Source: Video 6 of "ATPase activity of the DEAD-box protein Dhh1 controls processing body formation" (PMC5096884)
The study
The authors ask how Dhh1, an RNA-binding ATPase of budding yeast, affects processing bodies, membrane-less structures containing mRNA decay factors. Besides work in living yeast, they mix purified components in a test-tube system and film what forms.

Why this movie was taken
It is part of the in vitro work and examines the role of RNA in the Dhh1 droplets. There are no cells. Recombinant wild-type Dhh1 tagged with mCherry (red, shows where Dhh1 is) at 6.25 µM was mixed with 0.075 mg/mL polyU, used as the RNA, in 20 µL; the assay mix also contains ATP. Droplets were left to form for 20 min before filming. After the first few frames, RNase A, an enzyme that degrades RNA, was added (1.5 µL of a 0.04 µg/mL stock); the exact frame is not given. A separate movie shows addition of buffer alone. Single panel, wide-field fluorescence, 60x objective, one frame every 10 s; no printed clock or scale bar.

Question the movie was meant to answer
What happens, if anything, to the number, size and brightness of pre-formed Dhh1 droplets after RNase A is added, and how quickly?

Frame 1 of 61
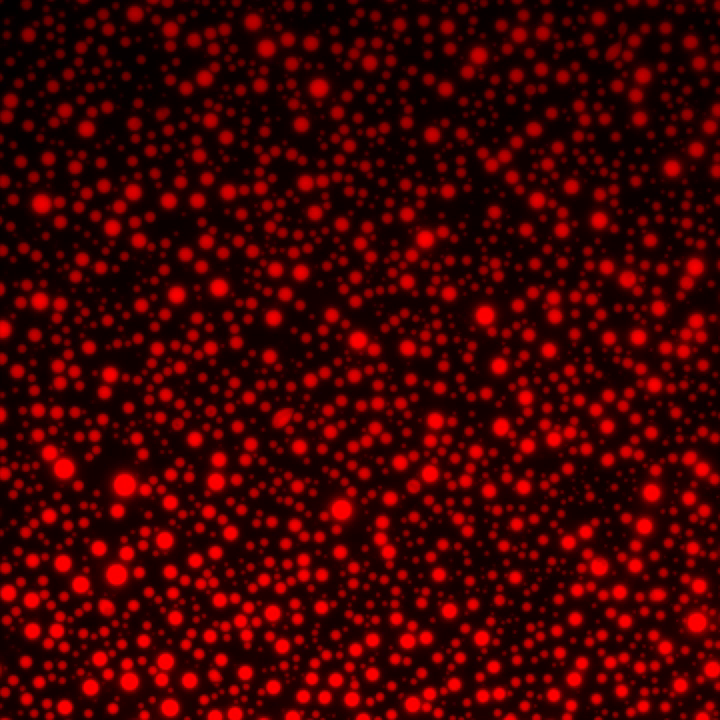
Dhh1 has condensed with RNA into a dense population of droplets, a minimal test-tube counterpart of a processing body. Dhh1 is a DEAD-box ATPase whose two RecA-like domains are known to close around ATP and single-stranded RNA. One polyU chain can hold many Dhh1 molecules, and weak contacts between these molecules, helped in other work by their disordered tails [PMC9156751], would link the chains into a separate liquid phase. In yeast, ATP hydrolysis, stimulated by Not1, releases the RNA and favours disassembly; no such activator is listed here, so the ATP-bound, RNA-clamped state is probably long-lived.

After 20 minutes of assembly, mCherry-Dhh1 is concentrated in about 2,000 mostly round, separate droplets, with little signal between them. Roundness fits surface tension acting on a liquid, and the wide size range fits growth by uptake and fusion, although one frame shows neither. A few dimmer, elongated bodies may be droplets spread on the glass or recently merged. Brightness falls off across the field, probably through uneven illumination rather than different Dhh1 content.

RNase A cuts after pyrimidines, so polyU is an ideal substrate. Adding it asks whether intact RNA is needed to maintain existing droplets, or only to form them.

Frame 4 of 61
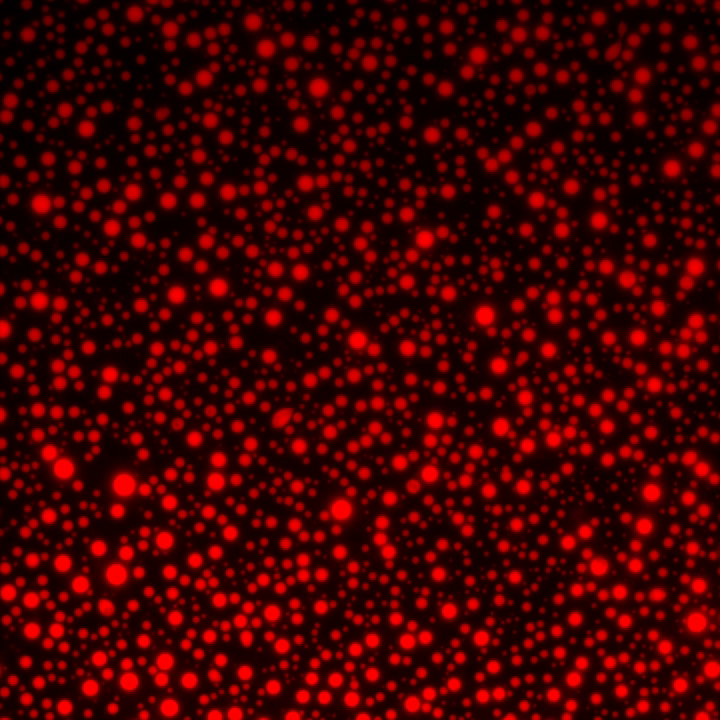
The Dhh1-polyU condensates hold steady as a population but still fuse locally. Over 30 s almost every droplet keeps its place, size and mCherry-Dhh1 brightness, with changes of only a percent or two. Stability at this scale does not mean frozen contents: Dhh1 may exchange between droplet and solution, with entry balancing exit, but a uniformly labelled droplet cannot show that.

At least three neighbouring pairs meet and join. In one, two distinct lobes become a single oval within about 20-30 s, so the phase is liquid while RNA is still intact. The fixed positions of most droplets suggest that they have settled on the glass, which limits fusion to close neighbours; a few faint blurs suggest that other droplets are still suspended.

The larger oblong body has not rounded up, so it is more likely pinned to the surface, or unusually viscous, than a freshly merged, fluid droplet.

This interval is the likely baseline. If RNase A is already present, it has not yet reached these droplets or has not cut enough polyU to break the network that holds Dhh1 together.

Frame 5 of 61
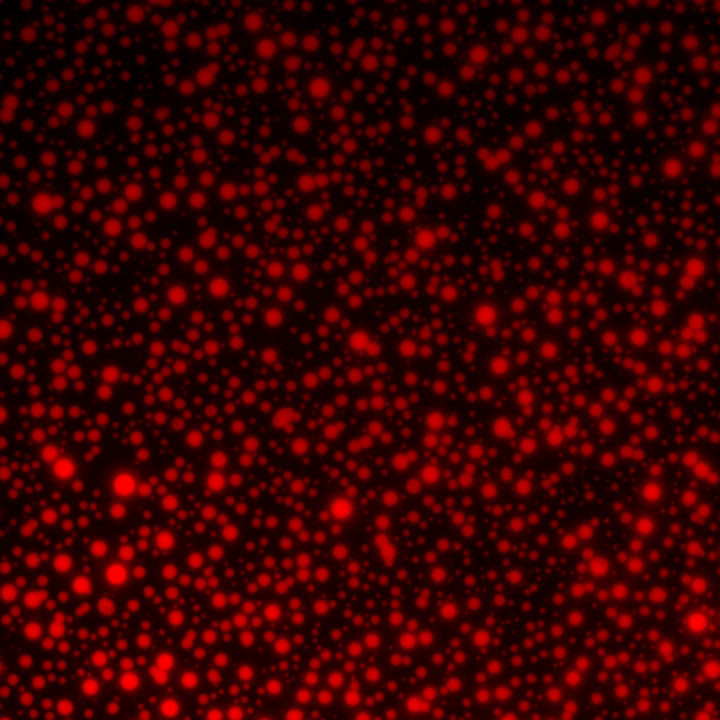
Something has just been added to the Dhh1 condensates: within one 10 s interval mCherry-Dhh1 dims by roughly a quarter in droplets across the field, the droplets look slightly broader, and many close neighbours join into lobed pairs and short chains. Almost none has disappeared, so this is not yet dissolution. The timing suggests that RNase A has been pipetted in, but the change need not be its enzymatic effect. In the companion movie the same volume of a storage buffer also dims the droplets, by about a third in one frame, and makes neighbours merge. Flow, a focus shift and local dilution can therefore produce a change of this kind without any cutting of polyU.

Flow that pushes settled droplets together probably explains much of the joining; the oblong body also joins its neighbours. Ready merging shows that the condensates are liquid and still free to move on the glass. The merged bodies remain lobed, so rounding takes longer than the time since they touched. Whether shortening of polyU has begun cannot be told from this frame.

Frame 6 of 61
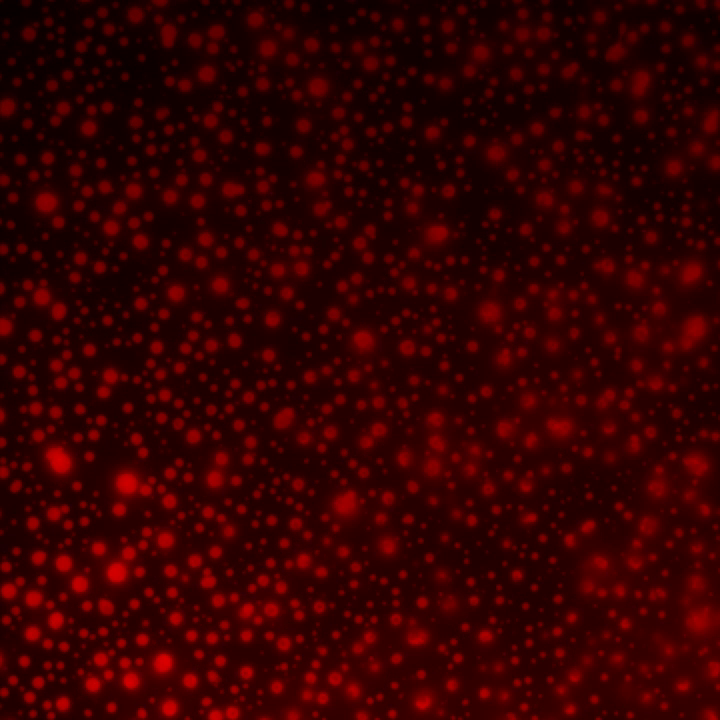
The Dhh1 condensates are being stirred and partly lifted while the solution between them brightens. In-focus droplets dim strongly in mCherry-Dhh1, a haze rises to about one and a half times its previous level, and toward one side of the field larger droplets look blurred and ragged, some with dim centres, beside small ones that stay crisp. That contrast fits droplets detaching from the glass and rising out of focus, while small ones stay attached.

Some Dhh1 is probably dissolving, because added liquid dilutes the mix, most strongly near the pipette, and RNase A may already be shortening polyU. However, adding buffer alone raises a haze of similar size and dims droplets in the same 10-20 s, so this interval does not yet report RNA cutting. The uneven pattern more likely follows the flow than a spreading front of enzyme.

Fusion continues. Several lobed clusters have become single rounded bodies within about 10 s, so these condensates are clearly liquid. The oblong body has taken in its neighbours and looks like a broader oval, although blur contributes.

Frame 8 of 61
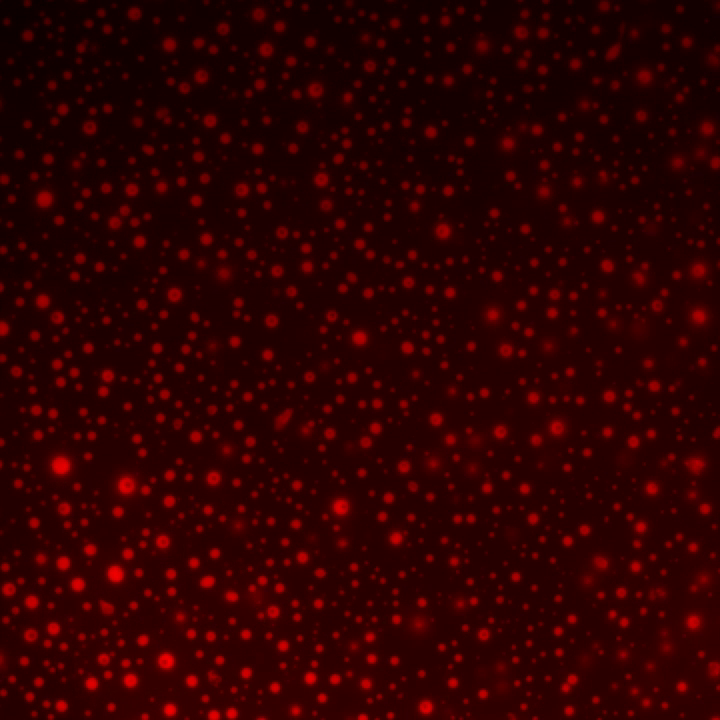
The Dhh1 condensates are settling after the disturbance, and may already be losing more material than mixing alone removes. Over 20 s small and mid-sized droplets narrow by about a fifth, partly because they return to focus, while many large ones regain brightness. Since just before the addition, droplet mCherry-Dhh1 has fallen by about 70%, against about 55% after buffer alone. The excess is modest, but in the direction expected if RNase A shortens polyU: each chain then links fewer Dhh1 molecules, so more protein must stay dissolved. The haze peaks and begins to ease.

Lobed clusters have become compact round droplets, so surface tension still outpaces dissolution. Droplet number falls, partly through fusion and partly because some droplets are out of focus.

Dim centres now appear in sharply outlined droplets across the field. They may be solvent-filled vacuoles, which form in DNA droplets under enzymatic digestion [PMC10275875], but buffer alone produces about as many here at the same delay. Dilution, trapped solvent or focus height are therefore sufficient, and they are not evidence of RNA cutting. The oblong body has narrowed without rounding, so it is probably pinned or stiffer.

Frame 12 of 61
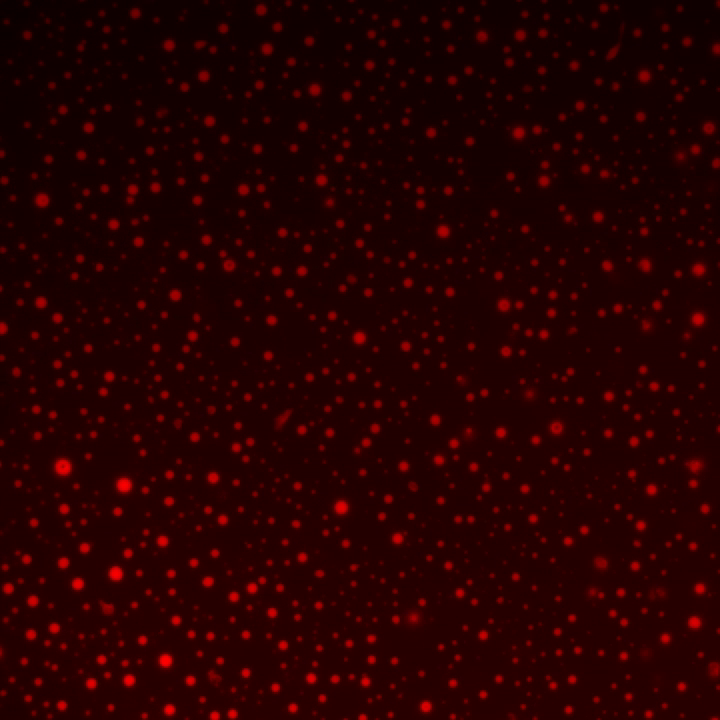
The effect of RNase A is now distinct: the settled Dhh1 condensates keep shrinking after the mixing disturbance has passed. Over 40 s the brighter droplets lose about a fifth of their diameter, close to half their volume, and total droplet mCherry-Dhh1 falls by nearly 30%. At the same stage after buffer alone, droplets hold their diameter and slightly regain signal. Continued loss is expected if polyU is being cut steadily, lowering the number of Dhh1 molecules linked by each chain.

Survivors stay round and bright as they contract, so Dhh1 leaves from compact liquid bodies rather than from a collapsing shell. The haze falls by about an eighth although droplets are releasing Dhh1; it also falls after buffer, probably as dissolved Dhh1 spreads into the rest of the drop and lifted droplets settle.

Most dim centres fill in. One of the largest droplets gains a prominent dim centre and then partly loses it, perhaps because solvent escapes more slowly from a larger body; a changing focal height could also alter these rings.

Several blurred droplets drift and then sharpen, so they were suspended and are now settling on the glass. Some haze and apparent droplet loss in my earlier notes therefore came from lifted droplets. The oblong body stays elongated while fading, supporting a pinned or stiff state.

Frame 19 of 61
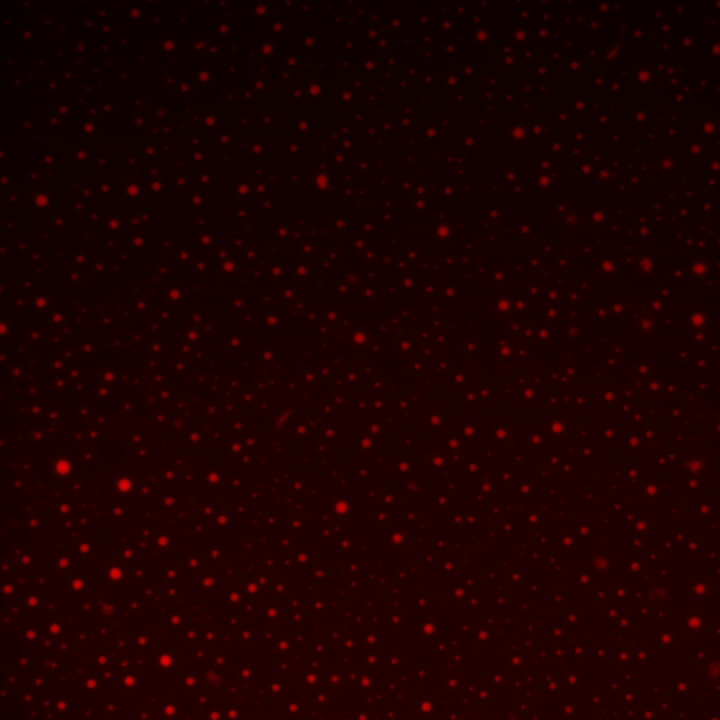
The Dhh1 condensates keep dissolving: over 70 s droplet mCherry-Dhh1 falls by almost half. The brighter droplets lose about another fifth of their diameter, and many of the smallest are nearly gone. After buffer alone, droplets at this stage keep their size and signal, so neither photobleaching at that rate nor dilution explains the loss. Continued polyU cutting by RNase A probably keeps raising the Dhh1 concentration needed to maintain the dense phase. Small droplets vanish first because they hold less material per surface area. Ostwald ripening would also remove them, but the large droplets shrink rather than grow, so net loss dominates.

The haze falls by about 15% as the droplets dissolve. The buffer movie shows a similar fall while its droplets persist, so the haze probably drops because Dhh1 spreads through the larger solution volume and suspended droplets settle.

The prominent dim centre fills within 10 s, consistent with vacuole collapse or a focus change. Several suspended droplets sharpen as they reach the glass. One lands against a settled droplet, forms a two-lobed body, and within about 30 s the two have merged into a single oval. The phase is thus still liquid after more than 2 min of apparent RNase exposure.

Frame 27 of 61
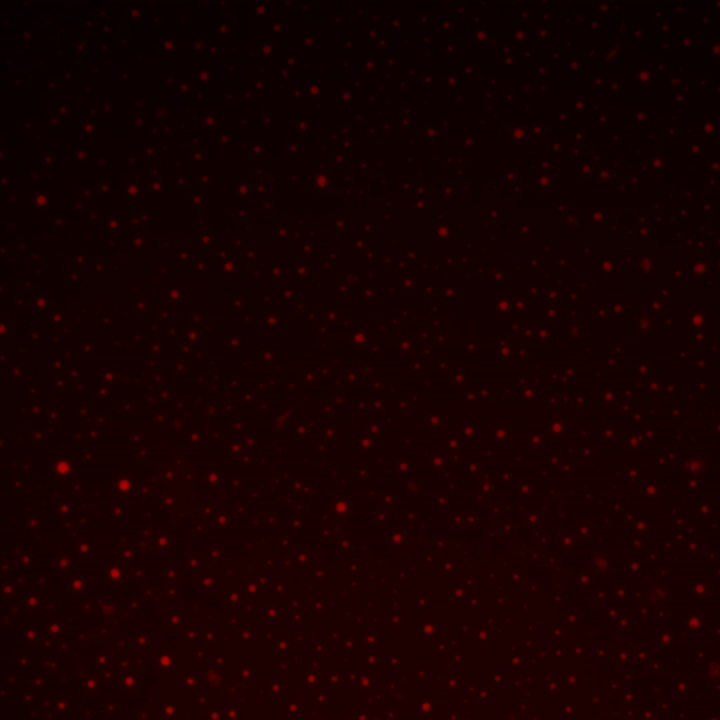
Dhh1 condensates are still losing material at a substantial, though slowing, pace: over 80 s total droplet mCherry-Dhh1 falls by about a third. The largest settled droplets narrow by 12-17%, which removes about a third or more of their volume, and the faintest small ones sink towards background. This fits continued dissolution as RNase A shortens the remaining polyU.

Large droplets dim as they shrink, as expected when their thickness falls and a wide-field image looks through less Dhh1. Photobleaching contributes little if the illumination matches the buffer movie, where droplets hold their brightness over this period. The haze dims as well, but it does so there too, so it is not a bleaching measure.

Most survivors keep their places, but not all are pinned. One larger droplet drifts across the glass, and a small mobile droplet moves in, attaches to a settled one and remains as an elongated pair for at least 40 s. Other small droplets appear briefly and leave focus. The body formed by the earlier landing is now a single, slightly elongated droplet, so its coalescence was real. Several dim, irregular bodies persist without rounding, probably surface-bound or less fluid Dhh1.

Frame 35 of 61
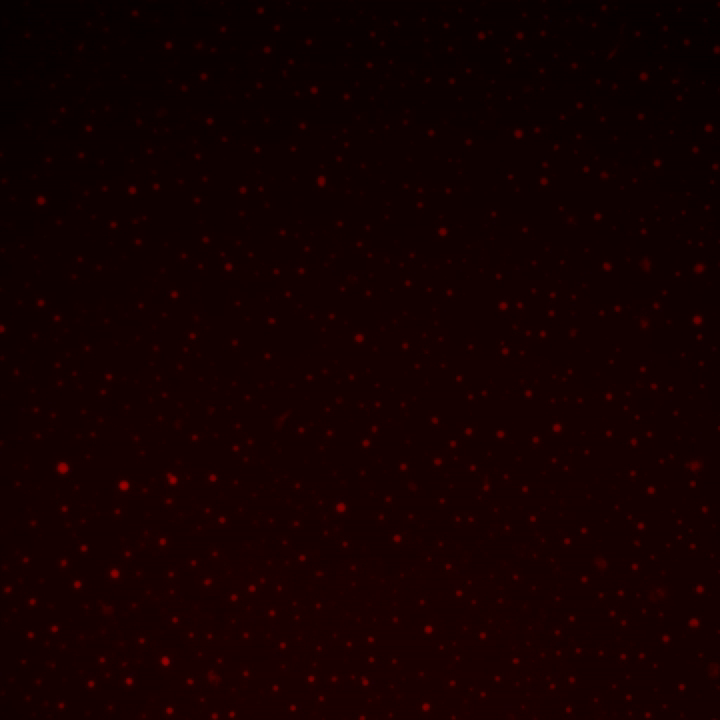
Dissolution of the Dhh1 condensates is slowing but has not stopped: over 80 s total droplet mCherry-Dhh1 falls by about a fifth, against about 2% at the same stage after buffer. The largest droplets narrow by 6-9% and dim; smaller ones are near the resolution limit, so their loss shows mainly as fading. Bleaching at the rate seen with buffer is too small to explain this. RNase A may be running out of accessible polyU, or the remaining dense phase may depend less on long RNA; the frames cannot separate these.

One sizeable droplet arrives from solution beside a small surface droplet, soft at first and then sharp and touching it about 20 s later. Smaller droplets pass briefly through focus and leave, so suspended condensates have also survived. The pair stays lobed for roughly 50 s more, whereas many early clusters rounded within 10-20 s. That alone does not show a more viscous phase. In the paper's assembly movie, without RNase, touching droplets can stay separate for minutes and merging clusters can remain angular for over a minute. Contact without coalescence or pinning to the glass would be enough.

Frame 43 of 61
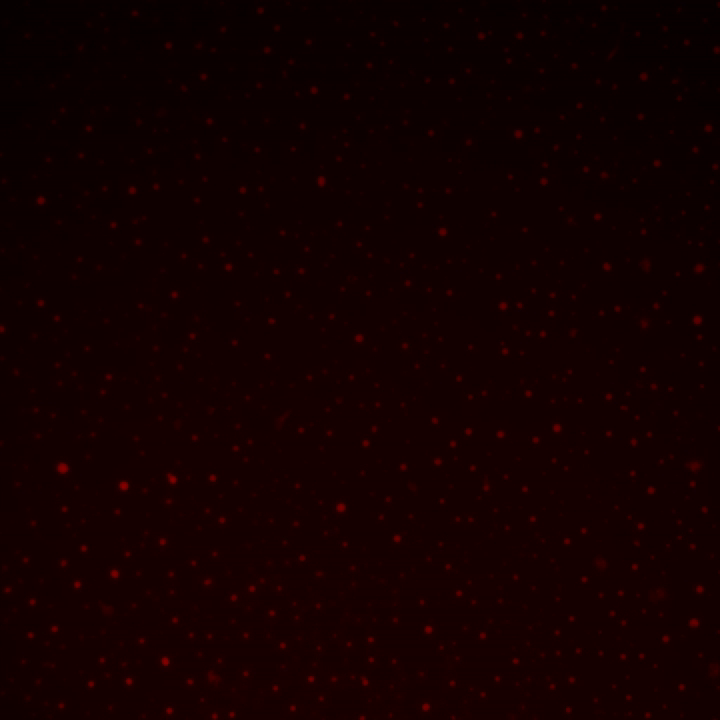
The Dhh1 condensates are approaching a standstill but still lose material: over 80 s the survivors keep their positions and nearly their diameters, with no clear fusion or landing, yet total droplet mCherry-Dhh1 falls by about 12%. After buffer alone the loss over this period is 2-3%, so slow dissolution probably accounts for most of the fading, both in the faint small droplets and in the large ones. Many small droplets are too close to the resolution limit for shrinkage to be visible.

More than 6 min after the apparent RNase A arrival, many condensates persist. The stated dose works out to roughly 0.2 nM enzyme, tens of thousands of times less than Dhh1; in other work Dhh1-polyU droplets dissolved with 36 µM RNase A [PMC9156751]. Slow, incomplete digestion is therefore at least as plausible as the exhaustion of accessible polyU I suggested earlier. Bound Dhh1 may also shield RNA from cutting. Early cuts shorten long chains most, which could explain fast initial loss followed by this tail.

The lobed pairs still do not round up, consistent with pinning or contact without coalescence; a more viscous phase is possible but not required.

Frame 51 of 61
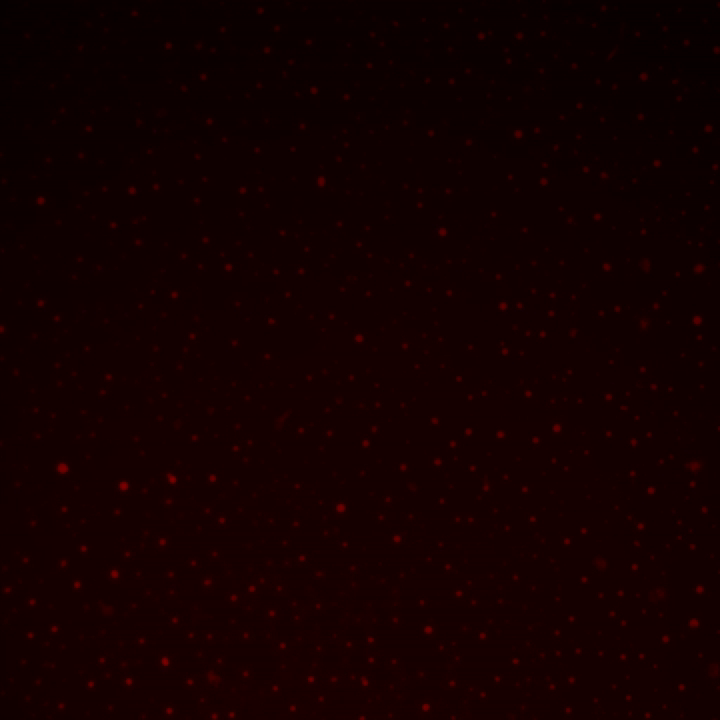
The surviving settled Dhh1 condensates are almost at rest: over 80 s nearly every visible one keeps its place and diameter, with no fusion, no lasting arrival from solution and no new settled droplets. Total droplet mCherry-Dhh1 falls by about 7%, still somewhat more than the 2-3% seen with buffer, so a trace of dissolution probably continues beside a little bleaching. The haze no longer falls and rises very slightly, so the solution is not simply bleaching away. One small mobile droplet comes into focus beside a settled one for about 20 s and leaves without joining it, so some survivors remain free.

The large droplets do not grow as the small ones fade, so Dhh1 is not visibly being redistributed by Ostwald ripening.

Nearly 8 min after RNase A apparently arrived, the outcome is therefore partial: rapid early loss, then a persistent remnant. Only Dhh1 is labelled, so the movie cannot show whether these survivors still hold protected or uncut polyU, are held together by short fragments, or persist mainly through Dhh1-Dhh1 contacts. ATP alone can drive Dhh1 into small, non-spherical particles in other work [PMC9156751], so contacts that need no RNA are possible. The lobed pairs and irregular bodies remain unrelaxed, still compatible with pinning.

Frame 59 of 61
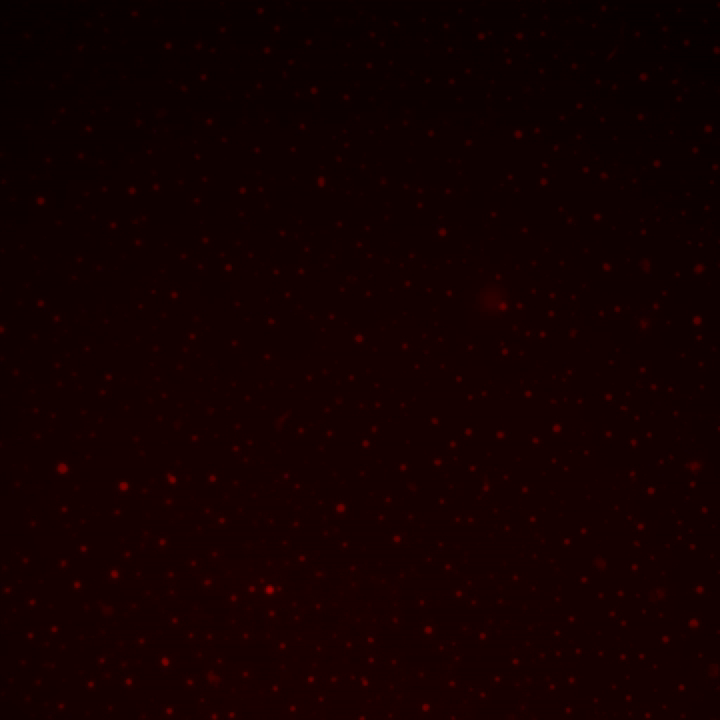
The settled Dhh1 condensates stay at rest, but suspended ones are still reaching the glass about 9 min after RNase A apparently arrived. A faint blur gives way within 10 s to one of the brightest droplets in view, already compact, beside small settled neighbours it has not visibly absorbed. A smaller mobile droplet passes through focus, and a second, larger blur near the centre is probably another condensate still above focus. Late arrivals probably started higher in the drop, so they indicate survival in bulk solution, not new assembly or regrowth. Glass contact is therefore unlikely to be the only thing preserving the remnant, and "at rest" fits only the settled population.

The arrival is about one and a half times as bright as settled droplets of the same diameter. Less bleaching is unlikely to explain that much, because settled droplets in the buffer movie lose only around a tenth of their signal in the whole run. Greater thickness, as in a free sphere compared with a droplet flattened on glass, or more retained Dhh1 is more likely; a droplet that met less RNase A could retain more. Settled droplets keep nearly the same diameters and lose only a few percent of their signal, so any remaining dissolution is very slow.

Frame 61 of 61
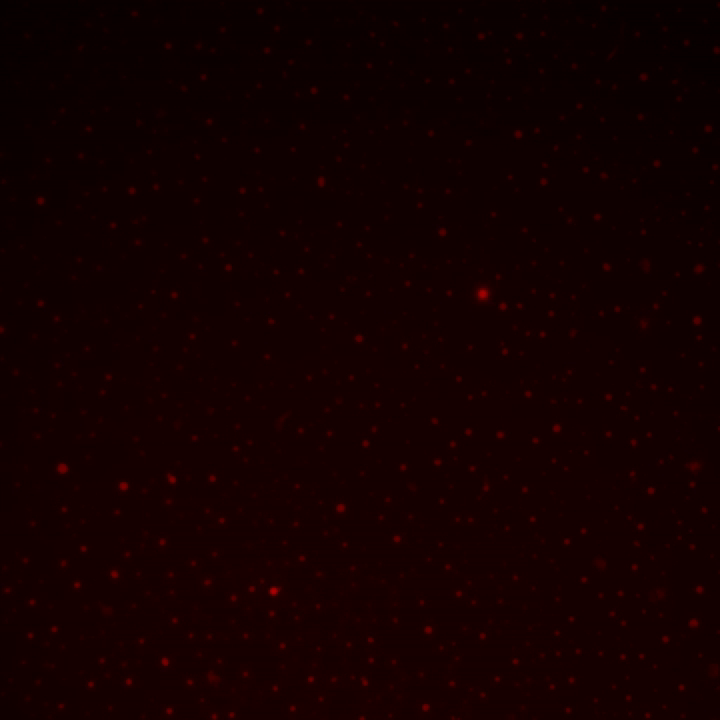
Condensates that survived RNase A in suspension are still reaching the glass, and they remain able to move and make contact. The blur near the centre sharpens within 10 s into a large droplet that, with the previous arrival, is the brightest in view, confirming that it was a condensate above focus. It then shifts sideways by nearly its own diameter, away from a fixed neighbour, so it is near the surface but not yet pinned. Larger droplets sink faster, so such a late arrival probably started high in the drop or grew by fusion in suspension. Its brightness again fits greater thickness or more retained Dhh1 better than reduced bleaching.

The previous arrival also moves slightly and now touches one of the small neighbours I had described as separate. A small lobe persists about 10 s later, so coalescence is incomplete or the two are only touching.

Settled droplets otherwise barely change. The movie ends with extensive but partial dissolution. Droplets given buffer alone keep most of their size once mixing ends, so intact polyU probably supports much of the dense phase here, while a Dhh1-rich remnant persists for over 9 min.

